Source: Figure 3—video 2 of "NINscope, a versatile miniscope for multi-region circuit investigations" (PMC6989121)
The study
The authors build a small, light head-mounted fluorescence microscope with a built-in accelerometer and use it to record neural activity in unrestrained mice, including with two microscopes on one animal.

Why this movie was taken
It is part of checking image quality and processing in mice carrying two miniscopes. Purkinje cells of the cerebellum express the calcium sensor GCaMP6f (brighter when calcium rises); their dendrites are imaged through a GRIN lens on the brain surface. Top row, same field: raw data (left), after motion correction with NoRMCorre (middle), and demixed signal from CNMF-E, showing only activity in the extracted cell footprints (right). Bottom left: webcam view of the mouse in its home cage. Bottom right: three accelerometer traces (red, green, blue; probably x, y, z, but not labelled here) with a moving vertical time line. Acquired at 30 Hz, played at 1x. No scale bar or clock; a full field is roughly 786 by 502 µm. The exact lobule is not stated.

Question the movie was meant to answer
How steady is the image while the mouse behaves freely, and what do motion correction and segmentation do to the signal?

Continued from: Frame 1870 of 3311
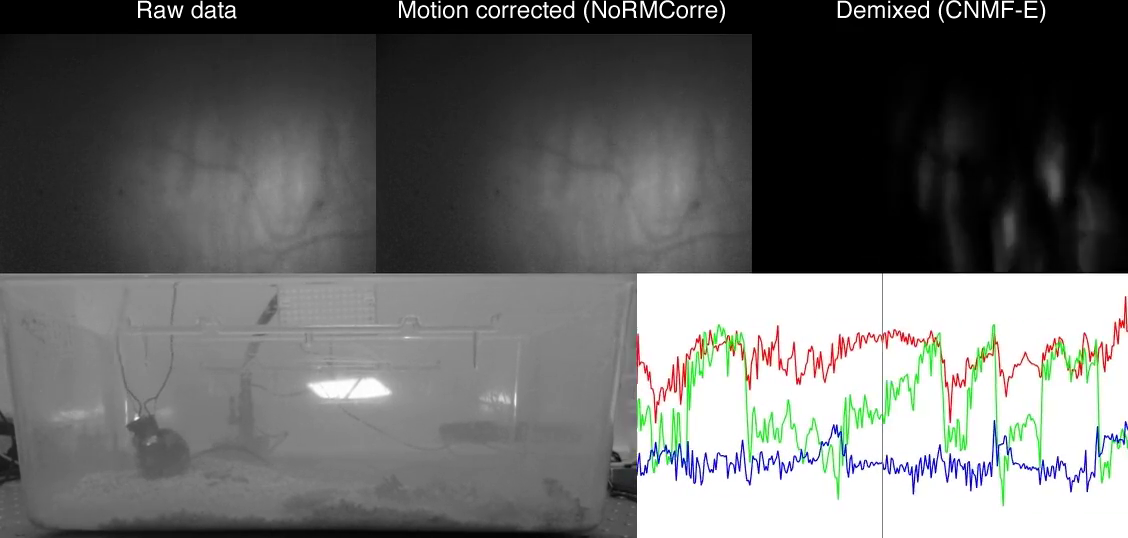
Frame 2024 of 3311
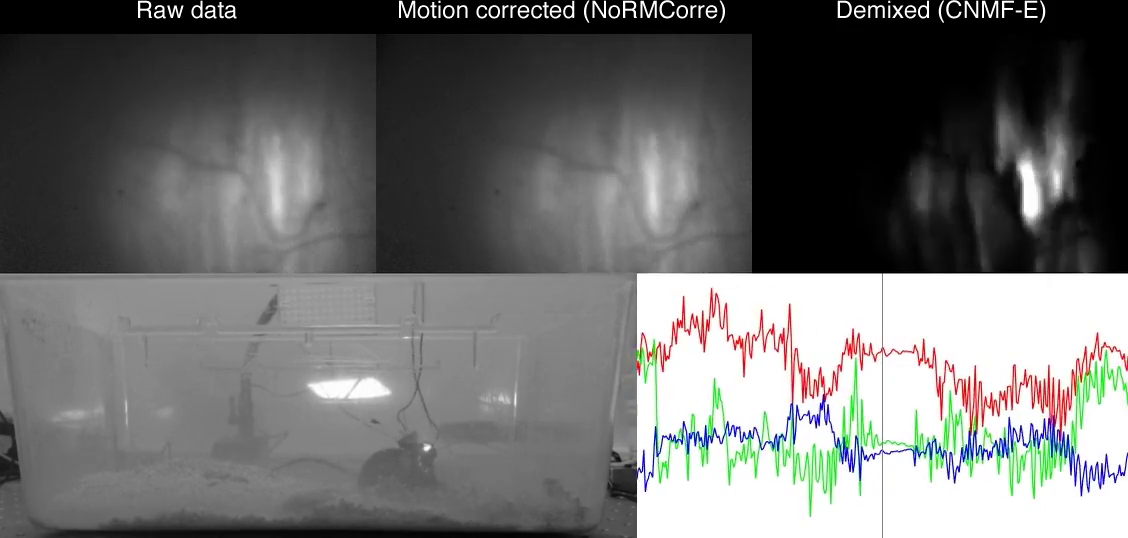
Purkinje cells in one compact cluster take in calcium strongly three times, about 0.7, 1.7 and 5.1 s in, with weaker and shifting activity between. The first time, a separate dendrite toward the middle flares with the cluster as the head tilts steeply. The second and strongest comes while the mouse is upright. About 1 s later most bands are nearly dark, although the tilt has again changed abruptly. As the mouse walks across, a dendrite toward the edge leads, then moderate signal spreads across many bands before the cluster flares again.

This recurrence suggests that synchronous climbing-fibre volleys repeatedly reach the same neighbouring cells, probably through shared olivary input. The cluster is bright in the raw view in the two largest flares and the vessels nearly hold position, so neither demixing nor sideways shift accounts for it.

None of these peaks comes during vigorous jitter, which weakens the earlier link between strong signals and locomotion. At the last, however, the head had stilled only about 0.2 s before, so the calcium could reflect stopping or carry over from the preceding movement.

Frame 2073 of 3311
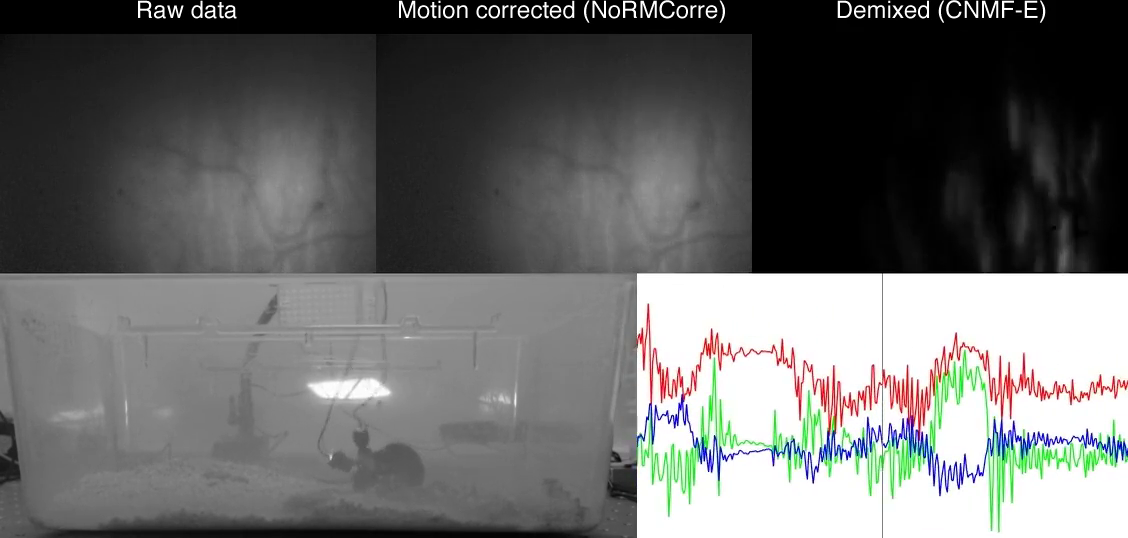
Purkinje cells lose the strong cluster signal, nearly fall silent, then take in calcium in a different, more scattered set as the mouse turns around. The cluster has largely faded within 0.27 s while the head is still. This fits a brief climbing-fibre burst near or before the stop, with GCaMP6f decaying afterwards, rather than drive sustained by stillness. A band nearer the middle brightens during that stillness, so some cells probably receive new input without obvious head movement.

As movement resumes, middle bands and one narrow dendrite are lit, but by 0.83 s, mid-turn, nearly all are dim. At 1.1 s, with the mouse facing the other way and its head jittering, several separated dendrites flare, probably from a fresh synchronous volley. They fade over the next 0.5 s although the jitter continues, so movement may accompany a volley without sustaining it. The vessels nearly hold position, arguing against sideways shift; the dendrite brightest when demixed is less striking in the raw view, so its relative calcium level remains uncertain.

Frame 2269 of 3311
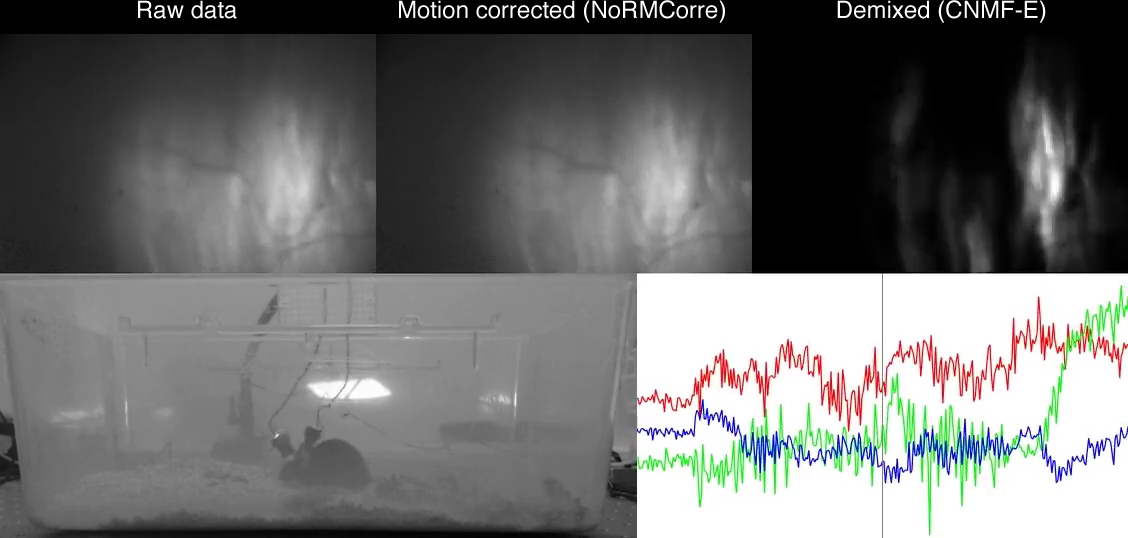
Purkinje cells pass from near silence through a quiet spell dotted with short flares to broader, stronger activation as the mouse starts moving again. As a large head tilt ends abruptly, only a few dendrites glow weakly. About 1.1 s later a compact cluster is bright, although the head has nearly settled. During the following two seconds it flares again several times at similar or lower strength, with other dendrites changing around it and the field almost dark in between, as expected from ongoing spontaneous climbing-fibre firing.

The cluster and a few neighbours are lit just before the accelerometer steps into renewed movement. That signal is no stronger than earlier flares of the same quiet spell, so it need not be motor preparation. One narrow band beside the vessel then flashes brightly in the raw view. Over the next 2 s, as jitter grows, separated groups light together, including dendrites across the gap, and the cluster ends brightest with middle bands active while the mouse advances.

The raw glow also rises broadly, probably from many active Purkinje dendrites above or below focus, although focus itself may contribute. The vessels nearly hold position, so sideways shift does not explain the build-up.

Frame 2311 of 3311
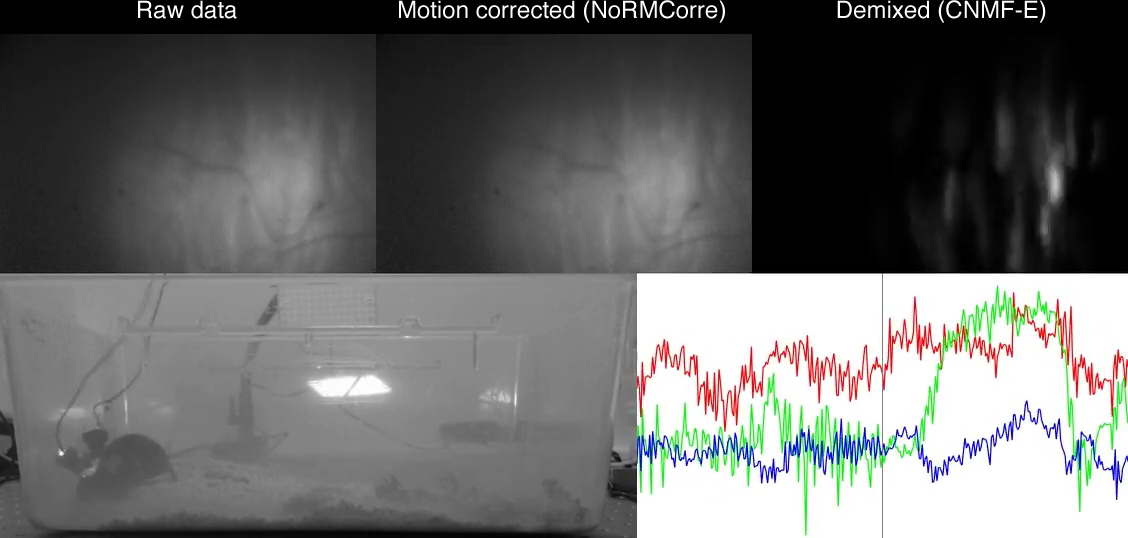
Purkinje cells run through three strong rounds of calcium entry about 0.4 s apart, then wind down as the mouse walks to the cage end. The bright cluster nearly vanishes within 0.23 s. By 0.47 s adjacent dendrites in it flare more strongly than before, dim again by 0.6 s, and by about 0.8 s the cluster, a narrow neighbour and bands toward the middle are bright together. Signal then falls back to weaker, changing sets, with one narrow dendrite leading at the end. This fits brief climbing-fibre volleys, each decaying before the next recruits overlapping cells. Three rounds are too few to show a rhythm, and in awake locomoting mice no 1–10 Hz oscillation was found in such dendrites [PMC3411825].

The sharpest accelerometer jolt comes about 0.1 s after the second flare is already visible, so that jolt did not cause it, though it could have contributed to the third. Activity weakens before the head jitter subsides, again showing that movement alone does not sustain strong signals.

The raw glow falls and recovers with the dendrites while the vessels nearly hold position, which supports active out-of-focus dendrites as its main source, although focus could still contribute.

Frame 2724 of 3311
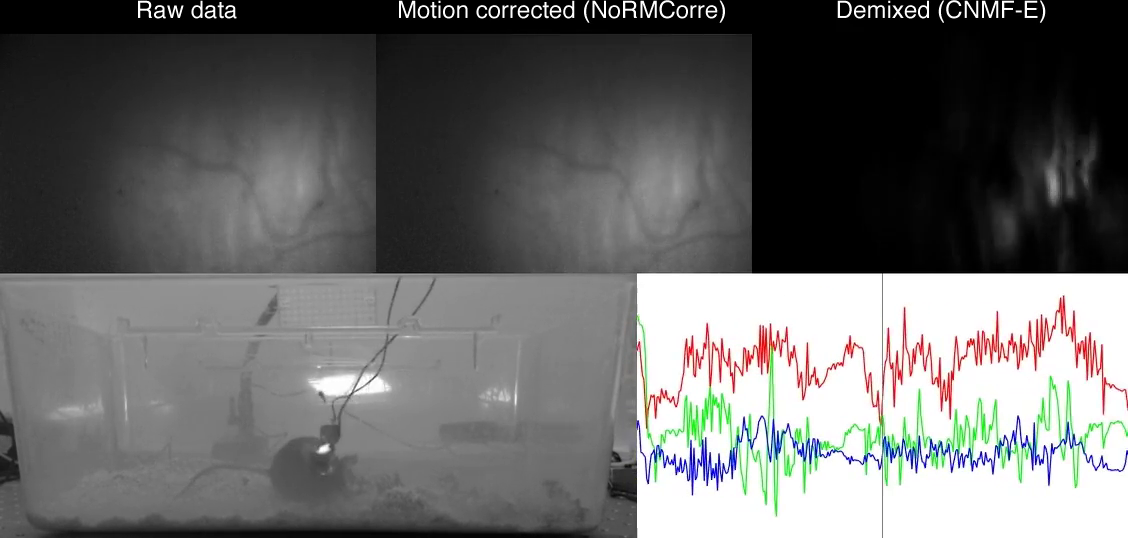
Purkinje cells fire two strong bouts around a rear, then spend much of the next 11 s weakly active between isolated flares. Many bands light as the mouse starts up, signal fades at the top of the rear, and after it drops back the compact cluster flares strongly for about 0.2 s at 2.6 s. From about 3.4 to 6.4 s most dendrites are dim and at times almost dark, despite walking and vigorous head jitter. Brief flares follow: a broad one near 6.6 s, the cluster near 8.6 s after near silence, and a wide set near 9.4 s that includes a short band above the vessel, away from the main group. A second rear brings only weak signal, and so does its end. The field is nearly dark at 13.4 s, then several bands and finally a compact group of narrow dendrites light.

Climbing-fibre volleys to changing groups are the likely cause. The two rears differ, one ending with a strong flare and one without, so dropping back to the floor does not reliably trigger a volley, and jitter again fails to sustain activity.

The strong bands also show in the raw view, favouring real calcium entry. The tissue slides by about 6 µm at the top of the first rear and returns.

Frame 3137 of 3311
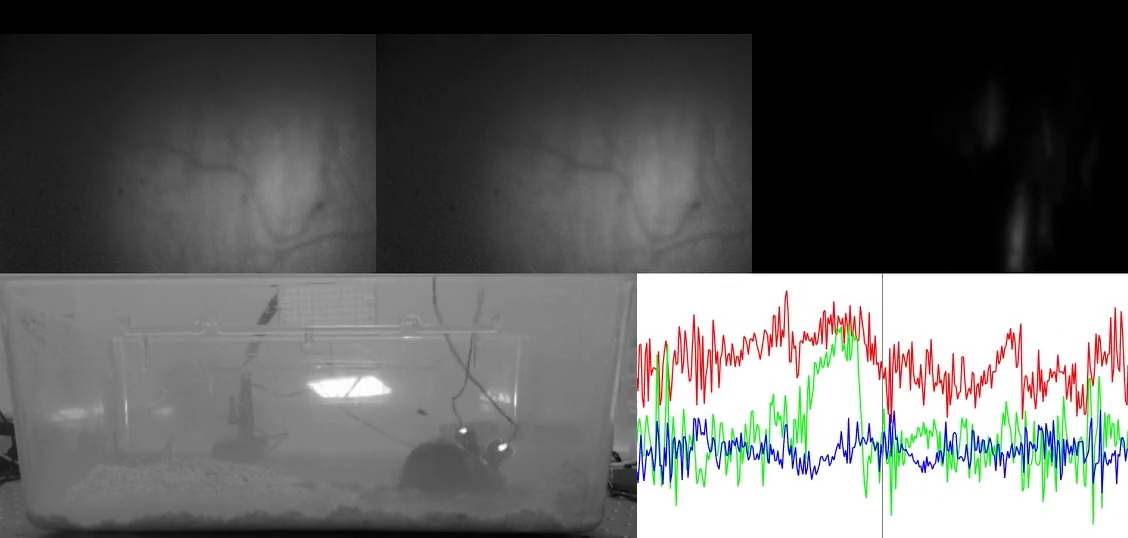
Purkinje cells keep switching between grouped calcium entry and near silence over about 14 s of walking and head-raising, then end nearly quiet. Broad rounds in the first second, as the mouse walks, give way to modest, shifting signal at the cage end, almost dark by 3.4 s. Once it is walking back, the cluster and a middle dendrite flare strongly with the short band above the vessel near 5 s, as the head rises; 0.4 s later, head still raised, the field is nearly dark. Those separated cells probably received overlapping climbing-fibre volleys. At the other end the cluster flares alone near 8.8 s, out of near silence, at a second head-up movement. A broad round comes near 12 s amid vigorous jitter, and a narrower one at 13 s as the head begins to rise again. After it drops, only a few dendrites are lit.

Several strong flares fall near the start or end of head-raising, yet others do not, and raised posture itself does not hold the signal up.

When demixed signal is weakest mid-walk, a patch beside the vessel still glows in the raw view, probably background fluorescence or activity CNMF-E misses. The vessels nearly hold position, arguing against sideways shift.

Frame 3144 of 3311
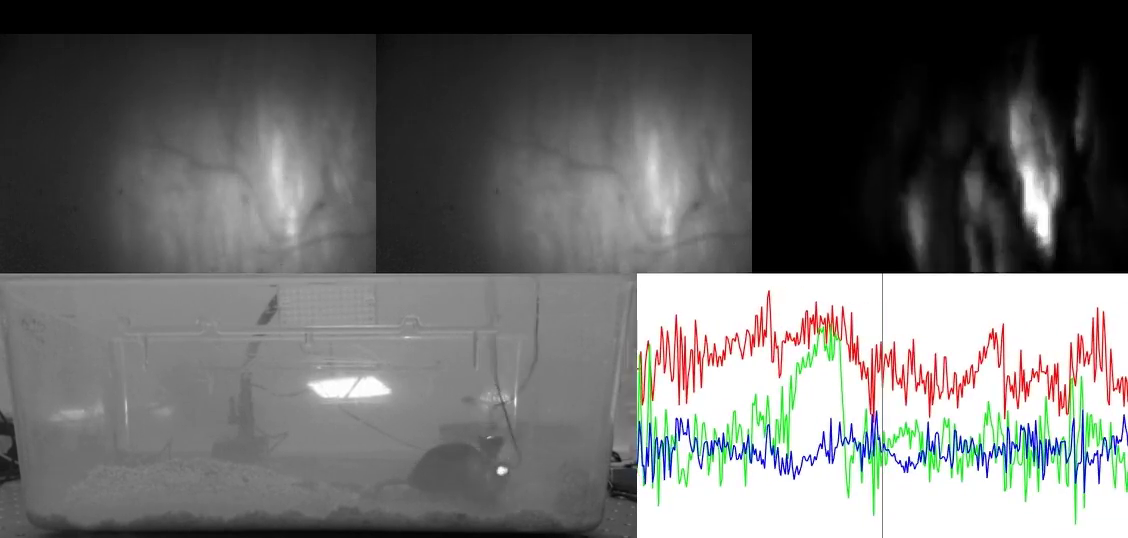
Purkinje cells jump from near silence to strong shared calcium entry in under 0.2 s. By about 0.17 s a compact cluster beside the vessel is very bright, with moderate signal in several separated bands toward the middle and one near the edge, and the pattern is largely unchanged at 0.23 s. The few dendrites lit beforehand, including the short band above the vessel, have faded. This is probably a synchronous climbing-fibre volley reaching a different set of cells; so fast a rise fits spike-evoked calcium reported by GCaMP6f.

The mouse, just down from raising itself, advances and lowers its head, and a sharp jolt comes about 0.09 s into the interval. Whether calcium rose before or after that jolt is unresolved.

The cluster is also bright in the raw view while the vessels nearly hold position, favouring real calcium entry over sideways shift.

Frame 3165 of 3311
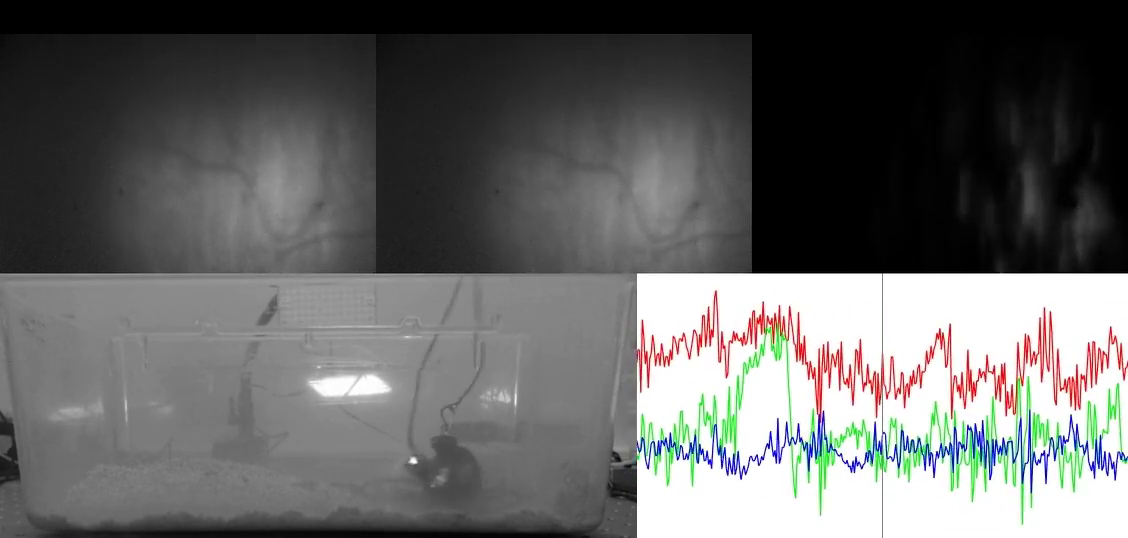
Purkinje cells sustain their shared calcium signal for about 0.23 s, then lose it within roughly another 0.33 s. At 0.23 s the compact cluster is still very bright and a band across the vessel has newly lit, while the middle and edge bands lit earlier have weakened. New recruitment during this plateau suggests a second, staggered climbing-fibre volley rather than one slow transient, although display saturation may hide some decay in the cluster.

The cluster then narrows: by 0.37 s most of it has dimmed, leaving a short core bright, perhaps cells activated last or most strongly. That too is nearly dark by 0.57 s, as expected from GCaMP6f decay once input stops. A central band and a patch across the vessel are slightly brighter by 0.7 s.

The mouse reverses direction during the decline, and moderate head jitter continues, so neither turning nor jitter sustains the response. The raw glow broadens, then falls, with the demixed signal while the vessels stay nearly in place, favouring a real calcium change, though focus may contribute.

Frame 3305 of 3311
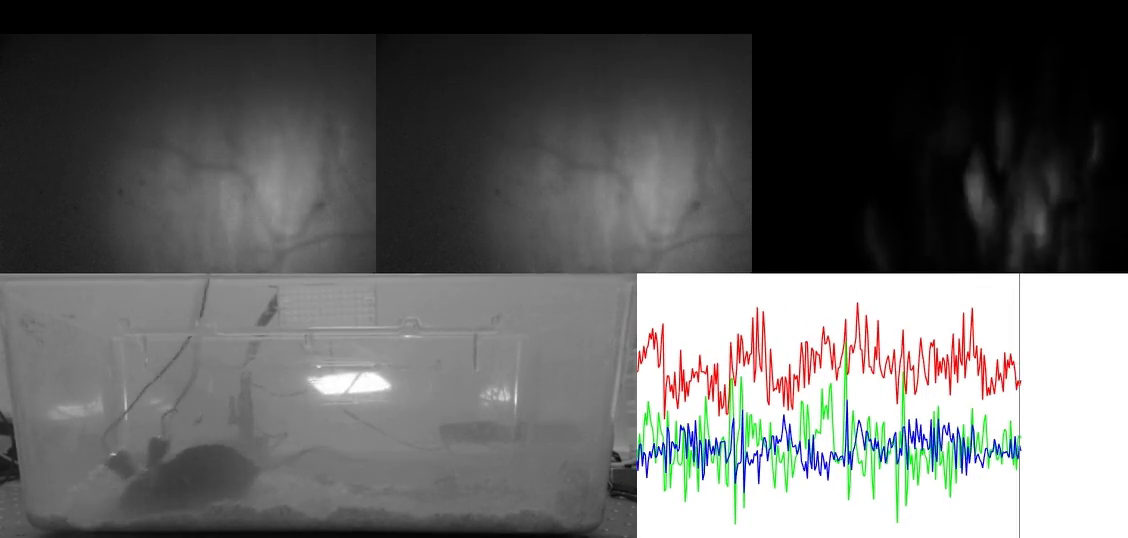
Purkinje cells re-fire at once, then pass moderate calcium signals among overlapping groups as the mouse walks the length of the cage, before one last strong shared peak. The cluster that had just gone dark flares again about 0.13 s in, with many weaker bands, and fades within 0.2 s. Signal then moves between middle bands, a short core of the cluster and dendrites nearer the edge, dropping close to silence at about 1.1 s. Near 4.3 s the cluster, middle bands and neighbours brighten together almost as strongly as in the previous big event; 0.2 s later the edge side leads, and the movie ends with a middle dendrite and a few others moderately lit.

Climbing-fibre volleys to changing subsets are the likely cause, with the first flare probably a fresh volley to cells that had just been active. Head jitter continues almost throughout, so locomotion again accompanies activity without selecting one fixed group or setting its strength.

The strong bands also brighten in the raw view while the vessels nearly hold position, which supports real calcium entry. The persistent raw glow beside the vessel is only modest when demixed, so much of it is probably background.

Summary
Purkinje cells are the cerebellar cortex's only output. Their edge-on dendrites take in calcium when climbing fibres fire, and GCaMP6f reports it; parallel fibres may add to the signal. The movie does not identify the inputs, so climbing-fibre volleys are inferred from the fast, grouped transients.

Over about 110 s, groups of dendrites took turns, and strong shared flares alternated with near silence, often within a second. Flares occurred in the first 10 s, including one while the head was still. From 10.4 to 16 s, in a hunched bout with small rapid head movements, summed activity fell to less than half its average elsewhere. It woke at 16.2 s. A first rear brought the strongest cluster signal (22.2 s), a second was quiet at the top and followed by a flare on landing (about 27 s). Walking at 30–31 s and turning at 41–43 s carried some of the broadest signals. Further strong events came at 51–53, 60, 75.6–76.4, 79.6, 104.8 and 109.8 s. Across the movie, head jitter and summed activity were barely related (r = 0.09, within chance), and drops from a raised head were not followed by larger peaks than expected by chance.

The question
Largely answered. Taking the field as 786 µm wide, vessels in the raw view wandered by about 2 µm (root mean square) and at most about 7 µm, less than a dendritic band's width. The drift was posture-dependent: head tilt explained about half of its component along the bands, with opposite shifts in the hunch and at the top of rears. Motion correction roughly halved it, to about 1.1 µm. In the paper's bead control, corrected beads likewise moved less. Summed activity did not follow the shift (r = −0.02). Vessels were about 20% less distinct in the first 20 s than late in the movie, so a slow focus change is possible, and lateral correction would not fix it.

CNMF-E removes the diffuse glow and vessel shadows and isolates dendritic bands. It does not preserve relative brightness between bands: at frame 1457 one band bright in the raw view is faint when demixed while another is bright in both. A band above the vessel tracked its demixed signal closely (r = 0.89 from 24 to 41 s) but was displayed about five times more weakly than the main cluster for the same raw contrast.

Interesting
1. The same compact cluster flared about forty times. It co-varied more with bands toward the middle (r = 0.54) and even with bands about 270 µm away (0.44) than with closer dendrites across the vessel gap (0.27) or at the edge (0.16); chance is about ±0.1. This could mean an olivary zone border near the gap. Confidence is moderate to low, since leftover background can raise correlations. Test with zebrin staining and olivary tracing.

2. One dendritic band above the vessel flashed repeatedly between about 24 and 41 s and was otherwise at baseline. This could be a cell whose input was strong for a limited period, or a focal plane that briefly favoured it. Confidence is low to moderate. Test with volumetric imaging or complex-spike recording of the same cell.

3. The hunched bout was the longest quiet period, although the head kept moving. This could be sensory gating during a self-generated, repetitive action such as grooming. Confidence is low: it happened once. Test over many grooming bouts, with video scoring and airpuffs delivered during and outside them.

